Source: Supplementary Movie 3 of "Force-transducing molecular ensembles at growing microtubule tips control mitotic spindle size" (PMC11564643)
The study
The authors build an artificial spindle from purified parts, without cells, and measure forces between two sets of microtubules. They study the minus-end directed motor HSET (kinesin-14) and EB3, a protein that binds growing microtubule tips.

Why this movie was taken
It shows the optical tweezers assay with motor and tip tracker together (movie legend: 10 nM HSET, 100 nM EB3; the methods give 20 nM HSET). Two polystyrene beads, 2 µm across, are held in two optical traps. Stabilised microtubule seeds are attached to them, and microtubules grow from the seeds (pig brain tubulin, part labelled with Alexa 647). CAMSAP3 blocks minus-end growth, so only plus ends are dynamic. Flow is off during recording. Confocal imaging in three fluorescent channels; the proteins used are mGFP-EB3 and mCherry-HSET, but the paper does not say which display colour is which. One panel; printed clock 00:00 to 02:14 min, about 1.5 s per frame (calculated from clock and frame count). Scale bar 2 µm.

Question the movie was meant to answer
With HSET and EB3 both present, how do microtubules from the two beads behave over time, and does the distance between the beads change?

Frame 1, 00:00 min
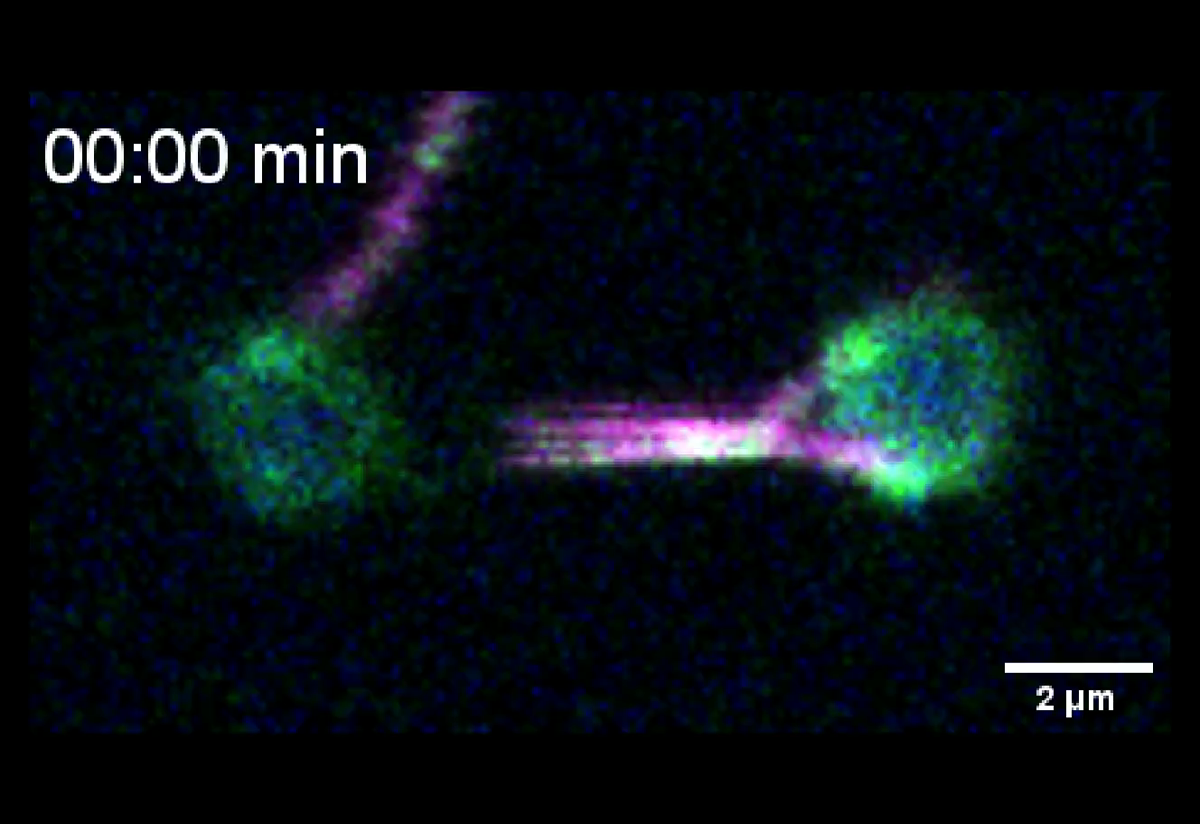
This is a minimal spindle in which two beads stand in for the poles. Microtubule seeds on each bead should send dynamic plus ends outward while CAMSAP3 holds the minus ends still. EB3 binds the growing tips. HSET grips one microtubule with its motor heads and another with its tail, then steps toward the minus end. From other work, it bundles parallel microtubules and slides antiparallel ones so that they overlap more, which here would draw the beads together. Kinesin-14s can also be recruited to plus ends by EB proteins, so the test is whether motor and tip tracker together can capture and pull opposing microtubules.

At the start the two arrays are not visibly joined. Two roots on the right bead zip into one bundle reaching toward its partner, stopping about 1.5 µm short of that bead's surface. The left bead's microtubule or bundle points away, out of the field. The right bundle is probably parallel and HSET-crosslinked; signals overlap most strongly just beyond the junction, though the channels cannot be assigned to HSET or EB3. Its frayed far end probably reflects a free tip swinging during the line scan, not separate filaments. Without a visible antiparallel overlap, there is no evidence yet of force between the beads.

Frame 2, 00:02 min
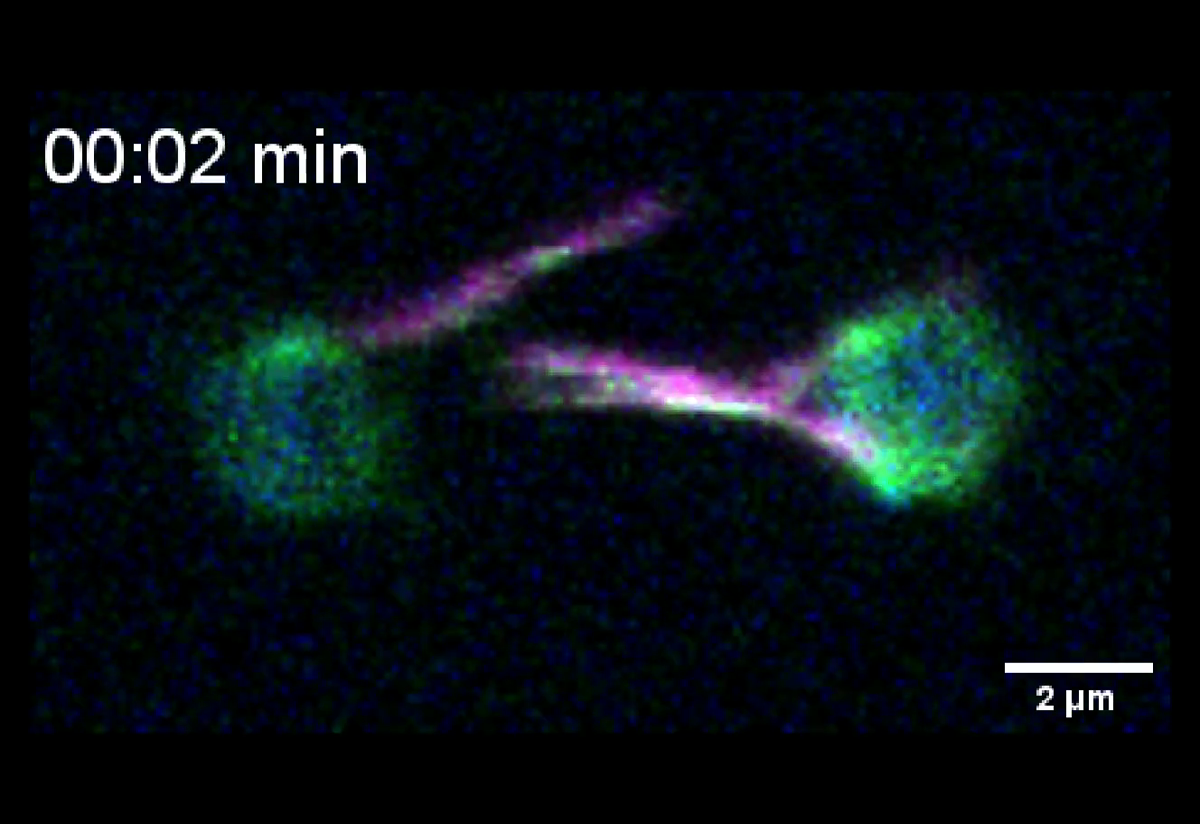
The left array has swung toward the gap in about 1.5 s, so its microtubule or bundle now runs beside the right bundle, pointing the opposite way. It turned roughly 30°, but its base moved around the bead by only about 20°, and the bead's own bright patch turned by about 10°. The swing is therefore probably part bead rotation and part bending or pivoting at the seed: a trap holds a smooth sphere's position but hardly its orientation, and a thin filament is easily deflected. A pull by HSET is less likely, because no filament visibly bridges the arrays.

The left array's far end is now in view, about 5 µm from the bead. A bright patch keeps its place about 3 µm along, so it moved with the filament; it could be an HSET cluster or EB3 on a shorter microtubule's tip. The right bundle also tilts toward its neighbour. The arrays are now within about 1 µm, probably antiparallel and close to capture, but bead separation is essentially unchanged, so no pulling is evident.

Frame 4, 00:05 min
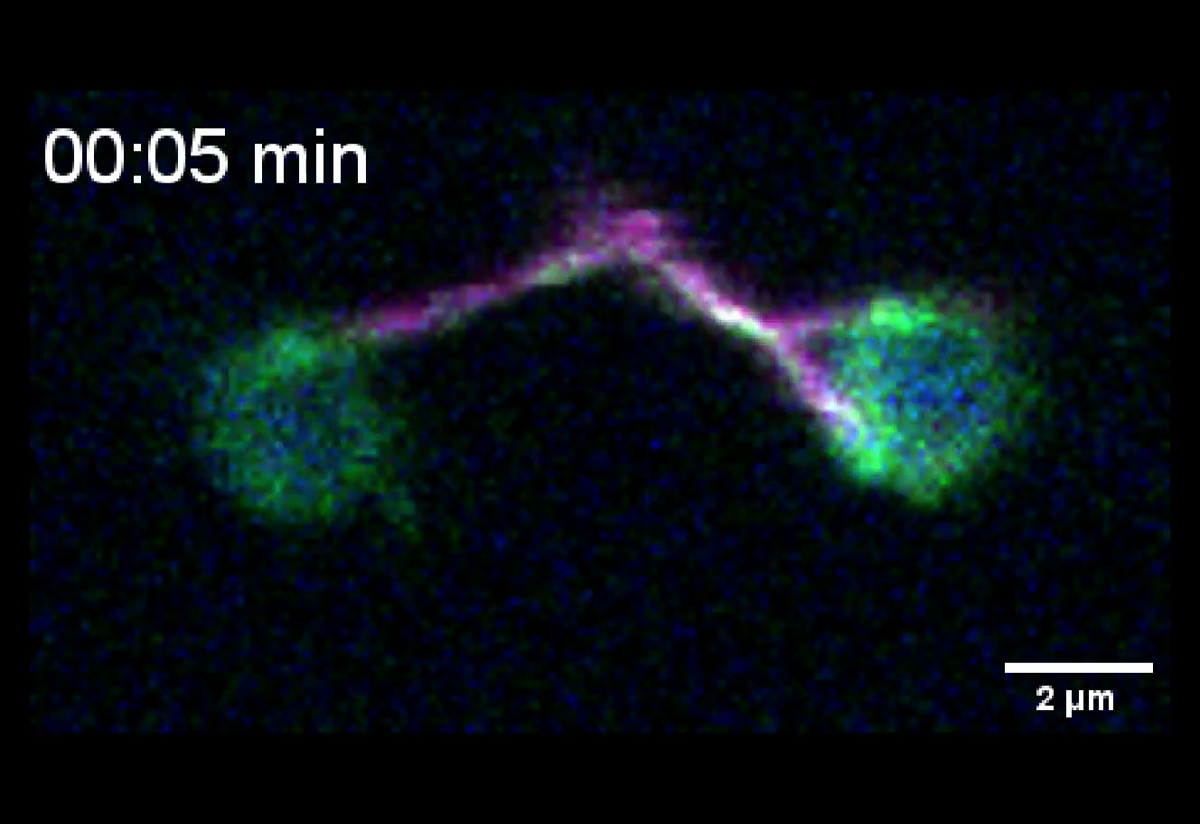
The two arrays have now made their first visible contact, with the outer part of the right bundle meeting the left array near its far end. The right bundle swung about 30°, mostly in the last 1.5 s, and its junction and both roots turned the same way around the bead, so rotation of the bead probably carried it there. Growth at typical rates would add only about 0.1 µm in this time, and HSET stepping, from other work, is also too slow for a micrometre-scale swing.

The arrays cross obliquely, and faint signal beyond the crossing probably comes from their free ends. If plus ends point outward, the contact lies near the plus ends of both, where HSET could crosslink them, possibly helped by EB3. A chance crossing is still possible, because the contact is new. Bead separation is essentially unchanged and the arrays form a slack tent rather than a taut line, so there is no sign yet of pulling.

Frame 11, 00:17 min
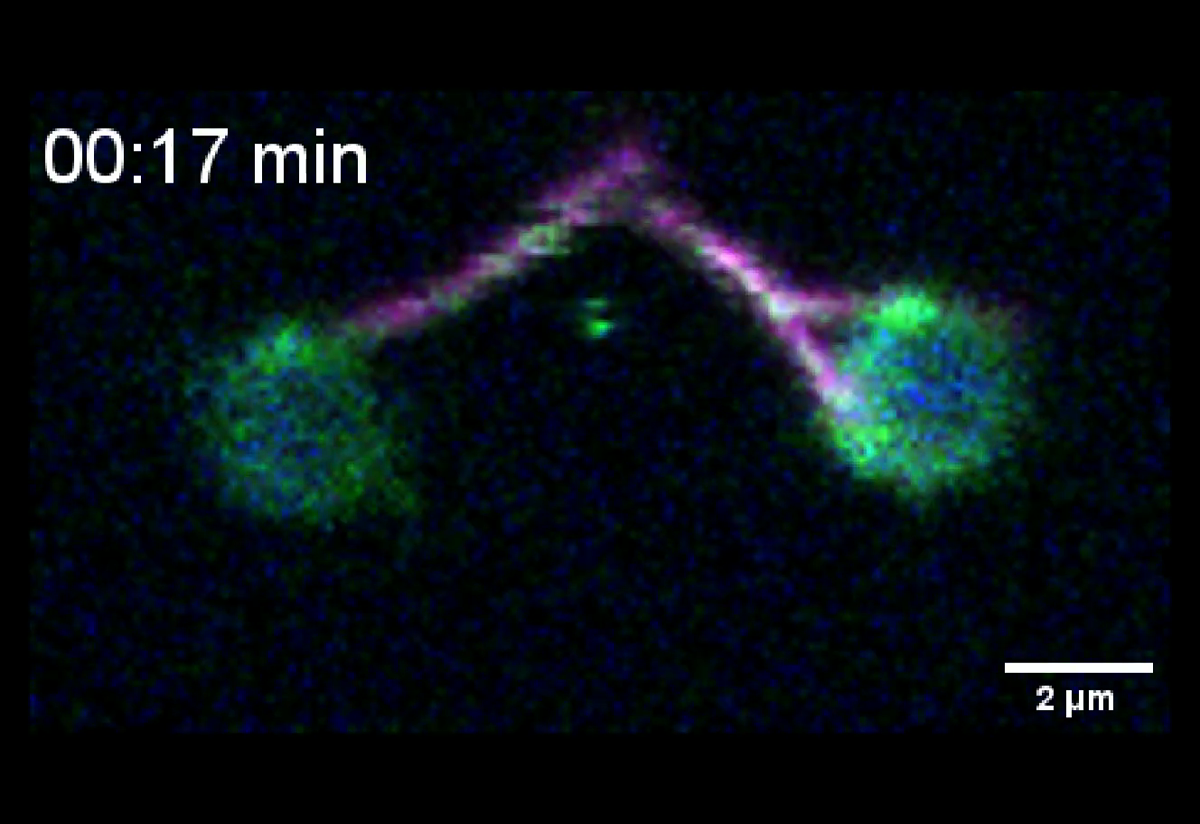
The arrays stay together for the whole 12 s, which makes HSET crosslinking more likely than a chance crossing: before contact, each array swung about 30° within 1.5 s, and now neither escapes. The junction acts as a flexible hinge. Sometimes the right bundle's free end projects past the crossing and sometimes the left array's does, as now. Both beads keep their orientation to within roughly 10°, so thermal bending of the filaments, and slip at the crosslinks, probably cause most of this motion. The left array has tilted more steeply and the peak is higher, but this is close to the range of the back-and-forth and is not clear sliding.

The left array's patch, when distinct, remains about 3–3.5 µm from its bead. A growing EB3-marked tip would probably have advanced about 0.5 µm, so a stationary cluster now seems likelier. The speck below the bridge appears only now, carries no visible microtubule, and is probably a drifting protein aggregate. Bead separation is unchanged and the bridge is still bent, so the arrays are coupled without evident pulling.

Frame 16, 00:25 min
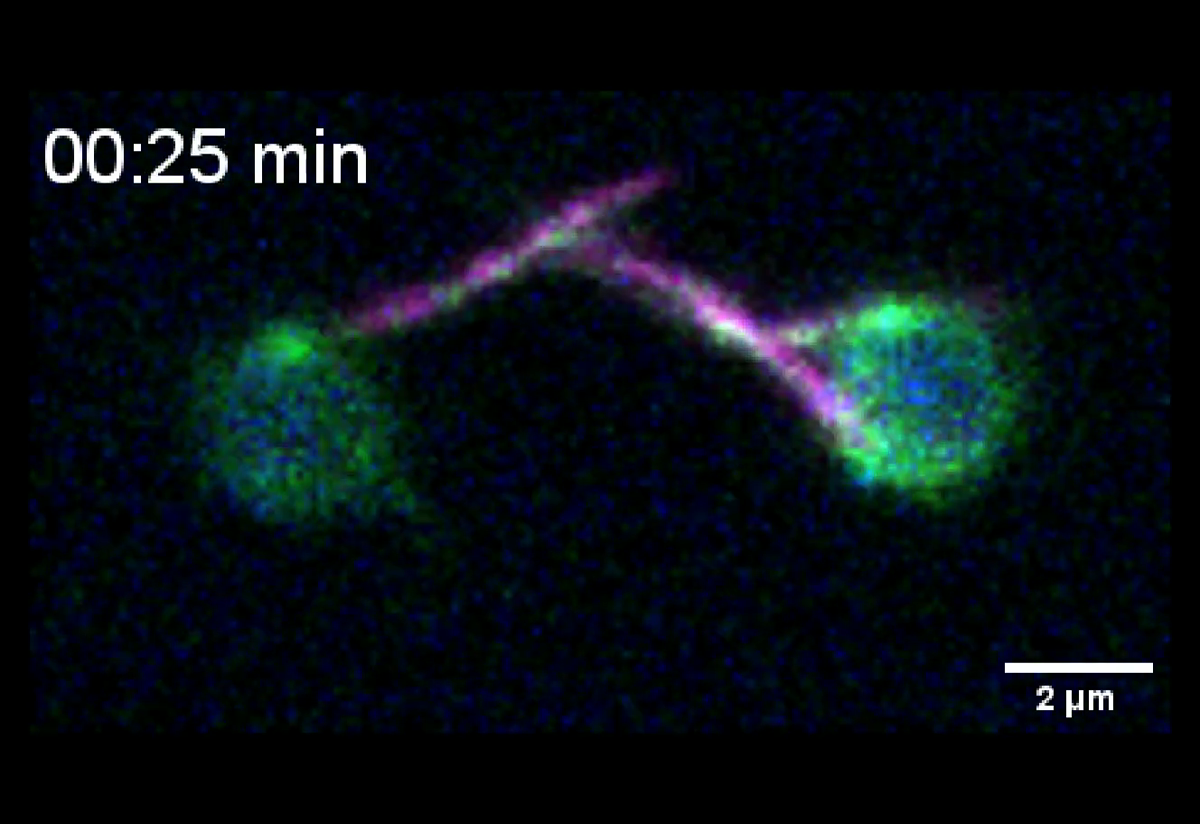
The junction has probably begun to move inward, giving the first hint of sliding. The contact stays about 3.5–4 µm from the left bead for several seconds, then shifts to about 3 µm, leaving roughly 1.7 µm of the left array projecting freely past it. The right bundle now ends on the left array's side instead of clearly crossing it. If the left plus end points outward, this shift is toward its minus end, as expected if HSET at the right tip, perhaps held by EB3, walks along the left array. However, most of the shift occurs within about 1.5 s, faster than typical HSET stepping, so thermal slippage or re-zipping of the right tip along the left array could explain it too.

The bridge is flatter, and the right roots have turned roughly 10° toward the partner. HSET could be taking up slack by rotating the beads, but Brownian rotation is similar in size. Bead separation is unchanged, so there is still no clear pull on the traps.

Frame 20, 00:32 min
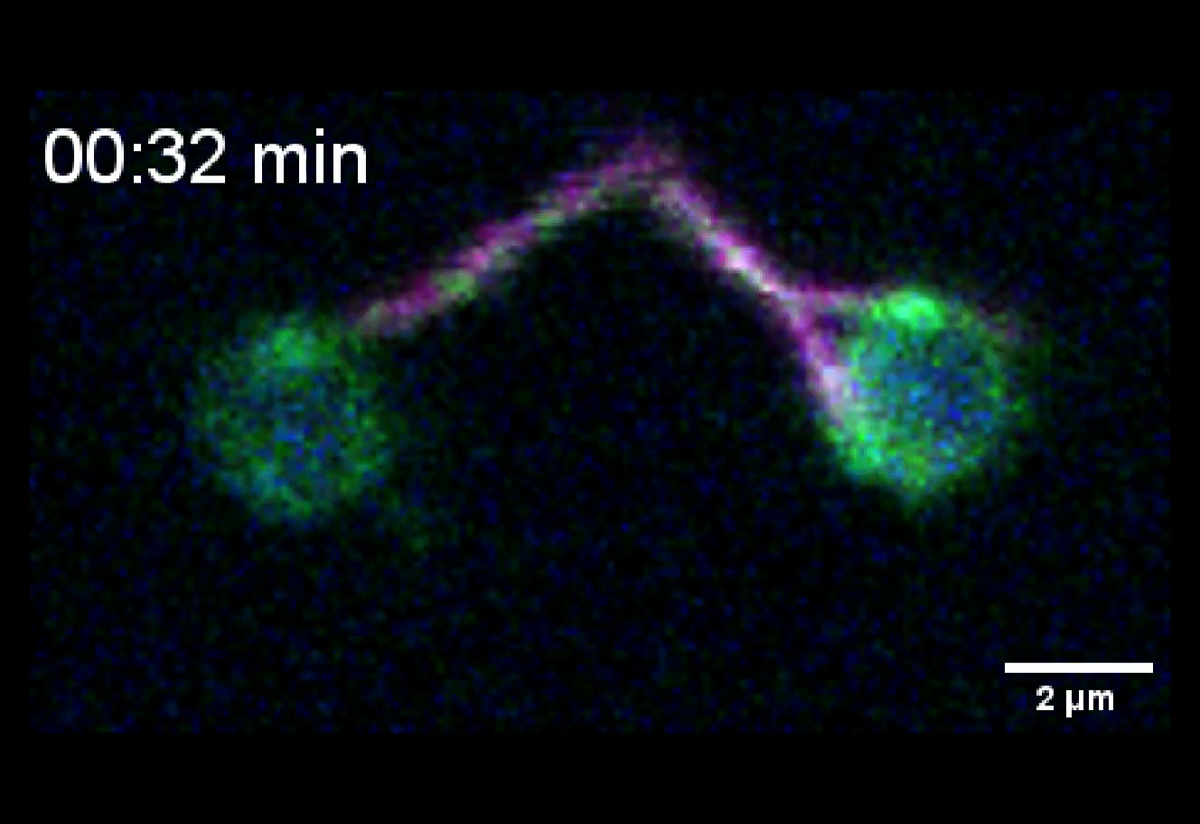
The crosslinked junction is holding, but it has not settled into steady sliding, so the inward shift I called a first hint of sliding now looks like reversible slack. Within 7 s the contact goes from well inside the left array out to its tip, back inside by 28 s, and out again at 32 s, when almost no free end projects. HSET stepping toward one minus end should not reverse like this. More likely, crosslinks hold the arrays together while overlapping ends zip, peel or slip as the beads rotate.

The right bead has visibly turned: its bright surface patch and the bundle have rotated about 20° in the same sense, away from the partner. This tents the bridge higher, opposite to HSET taking up slack. The left array stays near 5 µm, so its tip shows no clear growth. The right bundle's outer end could now lie along the left array as antiparallel overlap, but it cannot be resolved. Bead separation is unchanged, so no sustained pull is evident.

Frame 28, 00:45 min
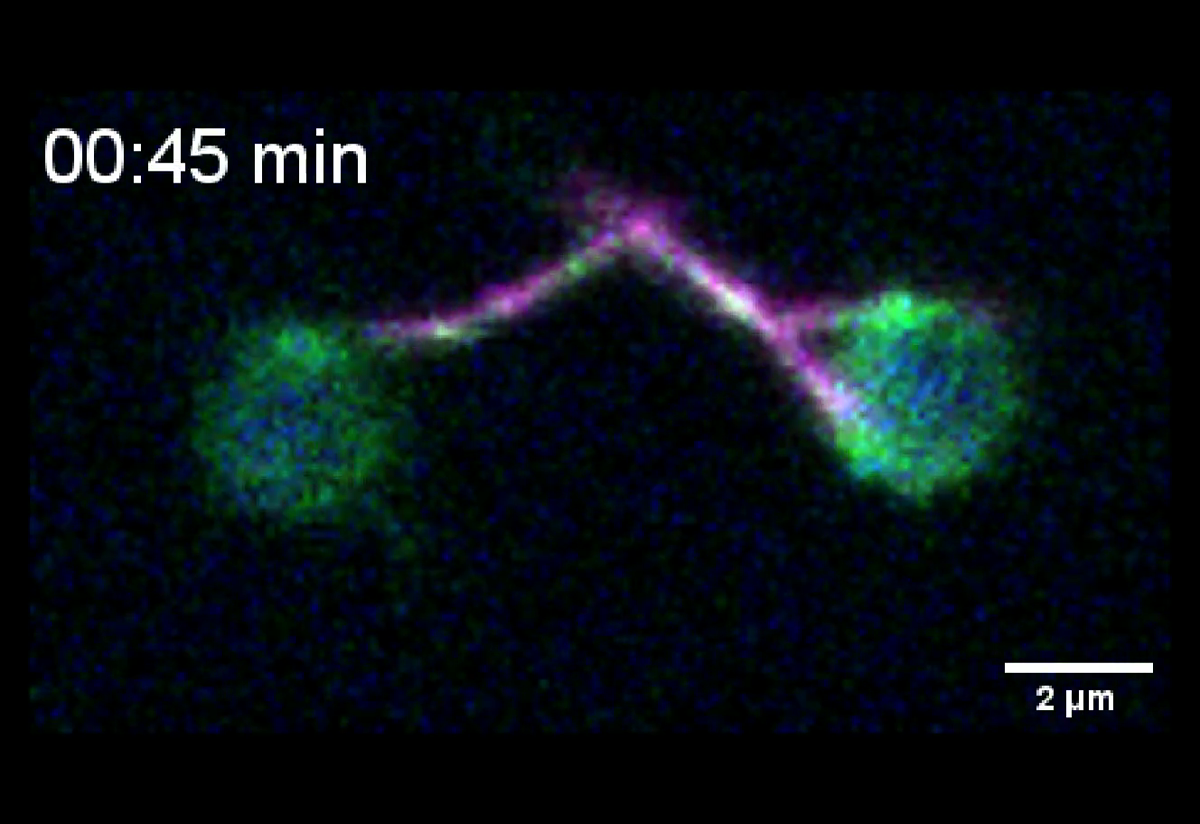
The crosslinked junction may now carry load, because the left array bends. For the first several seconds the slack hinge goes on wobbling, and the left tip still projects at 38 s. From 40 s the peak sinks about 0.6 µm while the left array bows, leaving its bead almost horizontally and curving up to the contact at about 30–35°. Thermal motion should barely bend an intact 4 µm microtubule. HSET drawing the contact inward is one possible cause, but simple tension would tend to straighten this array, and compression along it, from motors or crosslinks pushing the arrays apart, would also bow it. Rotation of a bead that holds the base stiffly, intrinsic curvature or a weak seed joint could produce the bend too. The direction of any force is therefore open.

The right bundle's free end again projects past the crossing, by nearly 1 µm. The left bead has turned about 10° toward its partner, while the right one is back near its orientation before the last tenting swing; similar shifts have reversed before. The left array's outer patch stays near 3–3.5 µm, with a second patch nearer the bead, supporting lattice-bound clusters over growing tips. Bead separation is unchanged, so any force is going into bending and rotation rather than shortening the spindle.

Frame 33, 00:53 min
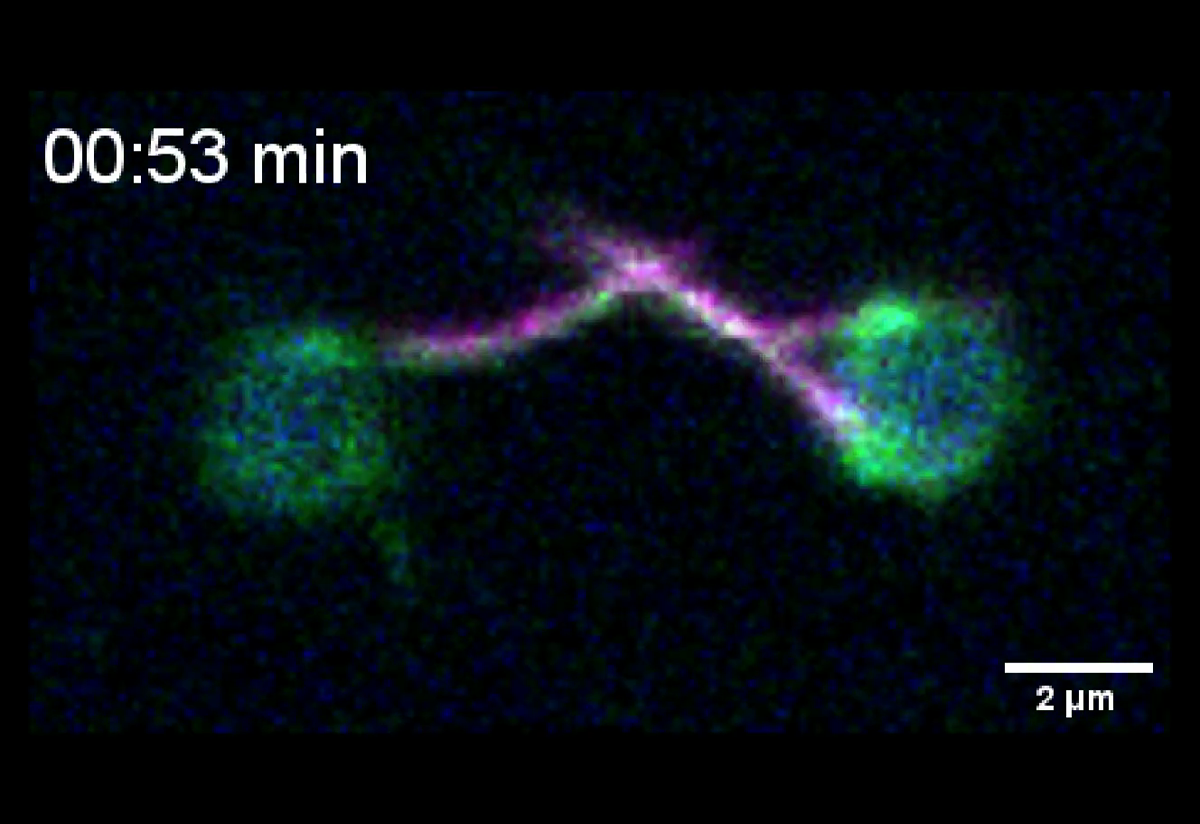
HSET may now be sliding the crosslinked arrays inward, because the slack is disappearing steadily rather than in back-and-forth swings. The bridge's peak sinks in every frame, by about 0.6 µm in 8 s, and the contact creeps about 0.3–0.4 µm toward the left array's outer patch, a useful lattice landmark. That contact moves at some 40–50 nm/s. Antiparallel sliding by fly kinesin-14 is similar, about 60 nm/s (PMC5992172), but HSET alone averaged only about 8 nm/s in one sliding assay (PMC13265731), so slip or zipping probably contributes unless the motors here are faster. The right bundle's blurry free end also seems to project farther past the crossing, as expected if overlapping ends slide past each other.

The left array stays bowed, and both beads have turned, the right one by up to about 10° and the left by at most a few degrees more, moving their roots toward the bead-to-bead line. Pulling on off-axis roots would do this, though slow rotation with slippage is not excluded. Bead separation is unchanged, so slack absorbs the shortening. A faint, short filament under the left bead stays uncaptured. EB3's part in holding the contact cannot be judged here.

